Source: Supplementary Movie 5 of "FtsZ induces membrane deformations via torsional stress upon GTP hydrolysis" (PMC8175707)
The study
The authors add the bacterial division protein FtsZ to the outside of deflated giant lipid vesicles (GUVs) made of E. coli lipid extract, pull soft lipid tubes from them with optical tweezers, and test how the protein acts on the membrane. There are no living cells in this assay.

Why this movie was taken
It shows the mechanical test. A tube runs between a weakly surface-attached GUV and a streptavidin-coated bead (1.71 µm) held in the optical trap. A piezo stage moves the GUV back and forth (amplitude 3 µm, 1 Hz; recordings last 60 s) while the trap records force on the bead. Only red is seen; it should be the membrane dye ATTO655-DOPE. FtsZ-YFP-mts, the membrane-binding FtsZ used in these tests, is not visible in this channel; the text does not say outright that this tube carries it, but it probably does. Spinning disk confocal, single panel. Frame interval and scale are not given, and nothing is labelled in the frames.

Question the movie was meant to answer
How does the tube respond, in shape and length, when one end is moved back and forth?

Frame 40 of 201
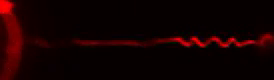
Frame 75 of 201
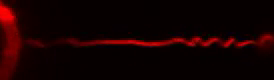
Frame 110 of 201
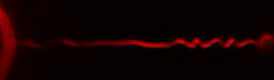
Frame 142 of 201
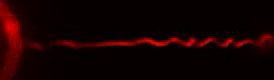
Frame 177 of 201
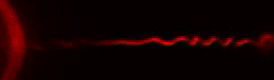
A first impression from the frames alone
The winding ratchets tighter and recruits a new turn toward the GUV. Seen: the outer coil crest ends about a micrometre nearer the bead than at the start (bead used as ruler), although the GUV is farther away at frame 201. Under compression, a broad bend next to the coil appears with about twice the coil's crest spacing (frames 63-69). It becomes shorter and deeper by frames 126 and 161, and is still visible near full extension (frames 172, 201). No old crest is lost. A passive spring would return to its starting shape. Inference: cycling may let FtsZ filaments slide, add or rearrange so that the tight coil grows from its edge. FtsZ accumulation with time alone, or rotation of the tube, could look similar.

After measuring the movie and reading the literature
Coiled tube tightens while being shaken
In one coiled lipid tube pushed and pulled about once a second, the coil crept up to about 2 micrometres toward the bead and a neighbouring bend sharpened into a lasting turn; an unshaken tube in the same paper does this too, but more slowly, so whether shaking helps is undecided.

The tests that would settle the cause cannot be run. There is no uncycled record of this tube, no protein channel, and no cycled lipid-only or mutant tube. What follows concerns one tube over 27 strokes.

A soft lipid tube, coiled near the trapped bead, is stretched and compressed by moving the vesicle at its other end. If the coil were a simple spring, each crest would return to the same place at the same point of every stroke. It does not. I fitted the stroke and followed the crests at matched phase. The bead stays still to about 0.15 px. Crests nearest it move 2 px or less, but the shift grows outward to 15.6 +/- 1.5 px for the fourth crest at full extension, about 1.9 um, and crest spacing shortens by about a fifth. The next bend moves bead-ward by 27 px at compression and becomes visible at full extension, where lateral rms rises from 0.29 to 0.81 px. Vesicle drift explains about 1 px, and a rigidly turning helix would move all crests alike. The observation stands, with one correction: a shallow bend is already there by the first strokes, so it is sharpened rather than made anew.

"Ratchets" is not supported in the strict sense. Only 12 to 16 of 26 steps go toward the bead, and most of the change falls in the first half, with a near stall in frames 81-150.

Does it need shaking? In Movie 3, an unshaken tube, a mid-tube bend also travels to the coil and packs against it. In Movie 4, with the low-GTPase mutant, four clusters moved less than 3 px in total over their tracks. The paper reports compression with time and GTPase activity. So shaking is not required for this kind of change.

It may still help. The cycled bend moved about 31 px in about 23 s; none of 14 independent Movie 3 windows reached that, the fastest of all windows being 19 px. Methods say that oscillation came after 10 min of imaging, when protein entry had reached a steady state. Against this, it is a different tube with slightly more protein, a protein cluster is compared with a membrane bend, and the still frames before shaking are indecisive. I rate ordinary ageing and shaking-assisted settling as equally likely.

What is left as new is modest: the spring was changing shape while its stiffness was taken from one 1 Hz amplitude. Filming one tube still, cycled and still again, with protein visible, would decide. Time and scale are inferred from the stated 1 Hz and 3 um.

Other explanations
1. Cycling starts or speeds up the compaction (settling under repeated load, with or without filament rearrangement). For: faster than all 14 independent uncycled windows; front-loaded after stroke onset; supposed prior steady state. Against: no step per stroke (12-16 of 26 steps bead-ward); stall at frames 81-150; different tube, and 0.08-0.09 instead of about 0.07 uM protein in force tests. The static control frames are indecisive: 0.05 px in 7 frames in the outer window but 0.59 px in the inner one, equal to the early cycled rate of 0.54. Probability 0.40.

2. Passive slack: excess membrane redistributes under the stroke without FtsZ rearranging. Not excluded; YFP and force are not shown. The paper says that for some vesicles the stroke does not fully unfold the excess membrane. Probability 0.12.

3. Rigid rotation of an unchanged helix: would shift all crests alike; the shift instead grows from under 1 px to about 16 px and pitch falls. Twisting from the GUV end with the bead end held is not excluded, but is real winding. Rigid rotation 0.03.

4. Vesicle drift, stroke change or focus: drift explains about 1 px. Focus or tilt changes which limb of a turn is bright but not the bead position. Probability 0.05.

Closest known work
Nearest: PMC8175707, the source (opened). Same: coils tighten and bends pack with time in uncycled tubes. Left as new: lasting shape change of the coil during the force oscillation, about a fifth in pitch in about 28 s, in one tube.
PMC7756778 (opened, passages): FtsZ-containing vesicles deformed repeatedly in microfluidic traps; filament and ring changes are reversible and ease later deformation. Differs: whole vesicles, FtsZ inside, reversible, no coiled tubes.
PMC7260177 (opened, passages): ESCRT-III corkscrew membrane tubes; no mechanical cycling or progressive tightening in the passages read.
PMC5780043 and PMC4557341 (search openings only, not opened): clustering of dynamin-amphiphysin helices; helical tubes made by kinesin. Distant analogues.

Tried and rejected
A steady ratchet: 12-16 of 26 steps bead-ward, no better than mixed. Frames 1-8 as an uncycled control: too short, two windows disagree. Contour length as a winding measure: turns overlap at compression. Crest 3 at compression: lost by merging. Opposite tilt of bright limbs at the two tube ends as opposite handedness: a tilted tube gives the same look. Movie 3 crest lists were noisy, so its green cluster was tracked; it is FtsZ signal, not a membrane crest, so the rate comparison is approximate. My first view that cycled and uncycled rates are alike was too generous and is withdrawn after a check. Positive control: a synthetic 1.0 px shift was recovered as 1.00 px.

